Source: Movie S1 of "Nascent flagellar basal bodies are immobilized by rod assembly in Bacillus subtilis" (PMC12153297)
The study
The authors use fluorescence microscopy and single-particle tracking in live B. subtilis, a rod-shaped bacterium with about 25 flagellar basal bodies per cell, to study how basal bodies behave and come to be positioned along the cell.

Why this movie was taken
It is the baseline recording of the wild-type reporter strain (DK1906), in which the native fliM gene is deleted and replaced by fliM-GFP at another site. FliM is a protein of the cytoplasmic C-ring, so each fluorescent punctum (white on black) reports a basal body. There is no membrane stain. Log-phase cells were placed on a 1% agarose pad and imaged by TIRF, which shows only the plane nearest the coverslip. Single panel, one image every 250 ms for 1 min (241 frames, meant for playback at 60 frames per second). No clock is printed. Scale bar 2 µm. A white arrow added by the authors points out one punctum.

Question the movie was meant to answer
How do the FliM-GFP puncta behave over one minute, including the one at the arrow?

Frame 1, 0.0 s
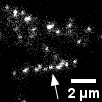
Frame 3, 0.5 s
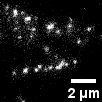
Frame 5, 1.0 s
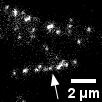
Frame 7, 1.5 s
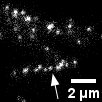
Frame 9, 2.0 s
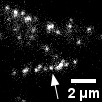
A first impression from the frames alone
One basal body moves by shifts between long dwells while more than twenty others stay fixed. Seen: in the kymograph the arrowed complex sits at one level for about 0-3.5 s and a higher one from about 4 s. It is raised again at about 15.5-19 s, drops back until about 22.5 s, rests until about 44 s, then reaches new levels by about 48 s and after 52 s. Neighbouring puncta keep their places. Known: a rod that crosses the peptidoglycan should fix a basal body. Inference: the mover lacks a secure wall anchor and is repeatedly caught at a few sites, such as wall gaps or membrane obstacles. Continuous diffusion at one rate explains this poorly. One complex cannot show whether the dwell sites are discrete or regularly spaced, and the kymograph pixel (about 0.08 µm) makes levels look more step-like than they may be.

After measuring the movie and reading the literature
A flagellar base stops and restarts between places
In this one-minute recording one flagellar base in a bacterium alternates between moving and standing as still as its fixed neighbours, so here stopping was not final; what stops it is untested, and a base in a mutant without the flagellar rod also stopped for about ten seconds.

What cannot be tested comes first: no movie carries a rod, hook or wall marker, so the cause of the stops is open, and the one rod-mutant recording speaks against the rod as a necessary cause.

A basal body crossed by a finished rod should be fixed in the wall. In this wild-type cell 16 isolated puncta are fixed, with flat mean squared displacement from 0.25 to 16 s. One of 17 tracked, the arrowed one, moves 191 nm in x and 276 nm in y. The reader's times are largely right, but the rest from 22.5 to 44 s contains side steps that the vertical kymograph hid.

In four dwells, the longest 12 s, this complex is as still as its neighbours; a fifth is less quiet. Switching between immobile and mobile states fits better than one diffusion rate or harmonic confinement. The gain, 39, exceeds all 180 simulations carrying real neighbour noise, whose maximum is 16.8. Against this, dwell length alone is borderline for very slow boxed diffusion, and the fitted switches are more frequent than the dwells seen by eye. Blinking between two fixed puncta is excluded by constant spot width.

Two parts of the reader's inference fail or weaken. Repeated sites are not shown: returns are as common in simulated diffusion. Wall capture is uncertain. In S3/S4, a strain without rod genes, the mover travels and then is quiet from 15 to 25 s in both colours, so one stop needed no rod. Strong two-colour excitation may slow basal bodies there.

S5 and S6 show single stops or starts. They do not add a clean repeated cycle; the usable part of one S5 track does not exceed the simulated range.

The paper reports the moving punctum and sorts tracks as mobile or stationary. Its Discussion and Fig 5 propose that rods stall, withdraw and remobilize the basal body. All five figures and Fig S1 were opened; none plots a trajectory or dwell. The nearest independent paper reports brief arrests of bactofilin foci.

What remains new is modest: measured, reversible arrest in one wild-type basal body. The deciding test is dwell times in the authors' raw tracks: failed rod insertion predicts that long dwells vanish in fliE, flgB and flgC mutants; a rod-independent hold predicts that they remain.

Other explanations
1. Drift or focus: 16 controls flat after correction. About 0.01.
2. Brightness exchange between two fixed puncta: old site falls from about 190 to 26 grey levels and new site rises from about 40 to 143, but spot width stays 1.1-1.4 px in the 44-48 s transfer, with intermediate positions. About 0.02.
3. One diffusion rate, free or confined: two-state gain 39, null maximum 16.8 of 180. Slow boxed diffusion remains borderline on dwell length alone. About 0.05.
4. Patchy or crowded membrane, or a protein partner, instead of the wall: not excluded, raised by the paper, and favoured by the stop in the rod mutant. About 0.7 as cause of the stops.
5. Failed rod insertion (paper's model): not excluded in wild type; about 0.2.
6. Detached C-ring: the paper finds moving FliM and FliF puncta stay co-localized, and in S3/S4 the two channels move together over 0-15 s; brightness in S1 is like neighbours. No FliF label in S1. About 0.05.
7. Tilt about a fixed rod: 200-300 nm is too large (inference). About 0.02.

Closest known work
PMC12153297 (source, opened): same movie; reports the mobile basal body, the stop in S6 and a reversible rod-probing model. Differs: no within-track dwell analysis or measured restart.
PMC4627819 (opened at matching passages), nearest independent paper: B. subtilis basal-body foci mostly static, under 20% move considerably in seconds; BacE foci move and arrest for 400-800 ms, also at basal bodies. Differs: the stop-and-go object is BacE, arrests are far shorter.
PMC12826062 (opened at matching passages): review, polar diffusion-capture of FliF; no stop-and-go tracking in the passages read.
PMC12327844 (opened at matching passages): FlhG and GpsB at nascent flagella; no mobility in those passages.
PMC13584718 (search abstract only): cites nascent flagellar mobility as enabling rod penetration.
E. coli free and restricted diffusion (source reference 104): not found in searches, not read; it may already hold restricted or intermittent motion.
Left as new: measured reversible arrest within one wild-type basal-body track.

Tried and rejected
- Return to the same sites (two dwells 6 nm apart, three near +100,+89 nm): simulated diffusion gives as many.
- Harmonic confinement: worse BIC than free diffusion.
- Blinking between fixed puncta: no broadening.
- Second mover in the neighbouring cluster: fit hopping in merged puncta; none visible in 6-s averages or the change map.
- S5 left mover as an independent two-state case: the first 27 s, before it nears a bright pair, give a gain of 13.6, inside the simulated range (maximum 16.8), so it does not qualify. Whole-track gains of 90 and 95 for the two S5 movers are contaminated by neighbouring puncta. The still-then-moving change itself is plain (2-s MSD 7866 nm² at 20-27 s; 4-s MSD 860 while still).
- S6 mover before 41 s: too faint for dwell analysis.
- S3/S4 after about 25 s: channels agree less (r 0.5, 0.29 over 15-40 s), and fading and a lost lock after 50 s in S4 make restarts unusable.
- Largest frame difference in S1 is at frames 2-3, where the drawn arrow is absent (a check and supplied sheet); annotation only.
- My first report gave 'p below 0.01' for each simulated set; the sets were 60-150 tracks with none reaching 48 frames, so that bound was too tight for the 60-track sets.

